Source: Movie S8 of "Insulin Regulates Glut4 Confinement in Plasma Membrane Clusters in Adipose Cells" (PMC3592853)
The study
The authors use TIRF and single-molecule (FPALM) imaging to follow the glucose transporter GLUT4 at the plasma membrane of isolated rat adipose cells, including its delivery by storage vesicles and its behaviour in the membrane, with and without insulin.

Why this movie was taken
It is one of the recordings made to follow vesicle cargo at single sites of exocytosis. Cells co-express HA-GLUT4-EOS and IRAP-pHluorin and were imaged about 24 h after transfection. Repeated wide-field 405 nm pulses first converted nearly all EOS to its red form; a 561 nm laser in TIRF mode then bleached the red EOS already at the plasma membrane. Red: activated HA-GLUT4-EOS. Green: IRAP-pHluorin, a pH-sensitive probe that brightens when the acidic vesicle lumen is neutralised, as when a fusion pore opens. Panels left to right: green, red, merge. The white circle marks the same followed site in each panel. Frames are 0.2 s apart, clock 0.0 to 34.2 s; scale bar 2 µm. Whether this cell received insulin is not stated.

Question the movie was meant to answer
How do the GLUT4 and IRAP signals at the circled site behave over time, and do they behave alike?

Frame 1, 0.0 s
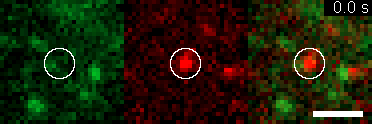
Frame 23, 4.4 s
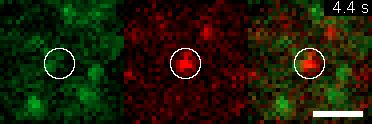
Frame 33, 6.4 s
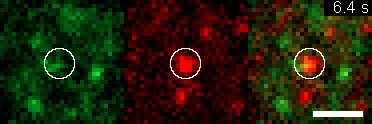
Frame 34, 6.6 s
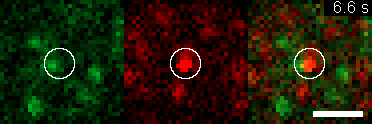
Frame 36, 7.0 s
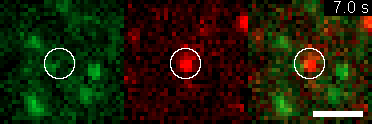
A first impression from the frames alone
The GLUT4 spot has a recurrent one-sided extension, and the IRAP left after fusion leans the same way. Seen: in many close-ups before and after fusion (for example 2.8, 4.4, 10.6, 13.0, 18.4, 28.8 s) a weaker GLUT4 extension of roughly two camera pixels projects from the same flank of the compact core. The 13.0 s IRAP flash is elongated along a similar axis, and the remaining IRAP at about 15-23 s often sits a pixel or so toward that flank. The notes treat the site as one spot. Inference: there may be two structures under the blur, a main GLUT4 body and a smaller partner or tubule, with the pore in or near the smaller one. That would explain why GLUT4 barely responds: most of it would be in a neighbour that did not fuse. A skewed point-spread function or channel offset could mimic this.

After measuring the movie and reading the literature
GLUT4 fusion spot has a lasting one-sided tail
At one fusion site in one fat cell, the bright GLUT4 spot has a lasting faint extension about 0.4 micrometres to one side, probably a second GLUT4 source, and after the fusion flash the second cargo protein IRAP shifts towards that side for about ten seconds, although the flash itself sits nearer the main spot.

The question is whether the circled GLUT4 spot is one body or two, and which one opened. First the limits: this is one site and one fusion event. No beads or single-molecule data are available to settle lens shape or colour offset, and the only other held GLUT4 spot in the field has a similar tail.

The one-sided extension is a real feature of the images. The core is clipped by the display, so I fitted it with clipping allowed for. Two round sources describe the averaged site better than one round or one elongated source, before and after fusion and in odd and even frames, though the fit is still imperfect. The second source lies about 430 nm up and to the right, at 21-24% of core amplitude. It persists on average through the movie while the mirrored position stays mostly near zero. The frames the reader named are ordinary samples of it.

Could it be a skewed lens image? For 85 other red detections the ratio on that side is 0.00 +/- 0.02, against 0.29 +/- 0.01 here. But the upper held spot gives 0.20 +/- 0.015. It lies under a vertical streak and may have its own neighbour. A ring test finds a weak upward skew in other spots too, and tail and core brightness are not shown to be independent. I therefore put a real second source at about 0.65.

The IRAP part needs rewording. In frames 66-69 the flash is centred 0.4-0.7 pixel from the GLUT4 core. It then steps 1.27 pixels, about 200 nm, in one frame towards the upper right. The largest reference-spot step in the movie is 0.79 pixel. This is within one channel, so colour offset cannot cause it. The remainder stays until about 23 s. Other movies allow a colour offset of zero to one pixel, so its place relative to GLUT4 is uncertain. The first flash frame is elongated along nearly the tail axis, but more strongly on the opposite side. In S7 the flash centre slides slowly without such a step.

My reading is a main body with a probable partner, fusion at or near the main body, and some IRAP held on the partner's side. What the partner is, and why IRAP stays, is untested. A pore in the partner is disfavoured; a second opening at 13.8 s remains possible.

The paper plots the site as one circle and says IRAP leaves completely. Held cargo with a second opening is known for neuronal receptors. I rate this a modest new case of a known kind.

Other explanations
Shape of the red spot:
1. Skewed lens image of bright held spots, about 0.25. For: held spot ratio 0.20; weak skew in other spots and S5; green reference elongated at -72 deg; positive though non-significant tail-core correlation. Against: near-zero ratio in 85 other detections; tail/core ratio moved from 0.26 to 0.34 (0.07+/-0.03, only about 2 SD).
2. One elongated cluster, about 0.1. For: the paper reports elongated clusters. Against: 430 nm exceeds its 60-240 nm, and the ellipse fits worse.

Behaviour of IRAP (separate question):
3. Colour offset produces the lean relative to GLUT4, about 0.35. For: red minus green was about +0.85 px in x in S7, +1 px in S5, 0 in S6. Against: it cannot create a step inside the green channel. With 0 to +1 px applied, the main flash is 0.4-0.9 px from the core and 1.9-2.6 px from the partner; the remainder is 1.2-1.9 px from the core and about 1.5 px from the partner (inferred from the fitted positions).
4. Second opening on the flank at 13.8 s, about 0.25. For: flank component rises to 231 as the core component falls to 22. Against: loss of core IRAP could uncover a fixed flank remainder, and clipping prevents a clean split.
5. Pore in the partner while the main body stayed unfused, about 0.1. Against: position of the flash.

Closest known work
PMC3592853 (source; opened, passages and figures), nearest: same site, GLUT4 retention and elongated clusters; differs in treating the site as one spot with complete IRAP loss. PMC4217495 (opened, passages): neuronal receptors held at the insertion site after partial release, some with a second opening at the same location; differs in cargo and cell, and no sideways step in the passages read. PMC10600063 (opened, passages): review of GLUT4 clusters and fusion-with-retention; no offset partner or displaced IRAP found. PMC3423385 (opened, passages): IRAP-pHluorin fusion sites near microtubules; no two-part site found. PMC11795275 (compound exocytosis in beta cells): search result only, not opened. Left as new: one example of a sideways IRAP step of about 200 nm and a 10 s remainder at a GLUT4 site with a one-sided tail.

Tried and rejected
Red fits ignoring clipping were replaced by censored fits. The merge panel is identical to the single panels, so is no independent check. The first masking of the green panel failed because the green colour table carries blue. The nearby pre-fusion green spot does not explain the frame 66 elongation or the later step. Registration from other movies gives only a 0 to 1 px bound. S6 red profiles were uneven all round, probably neighbours, and were not used. Independence of tail and core was tested and not shown.

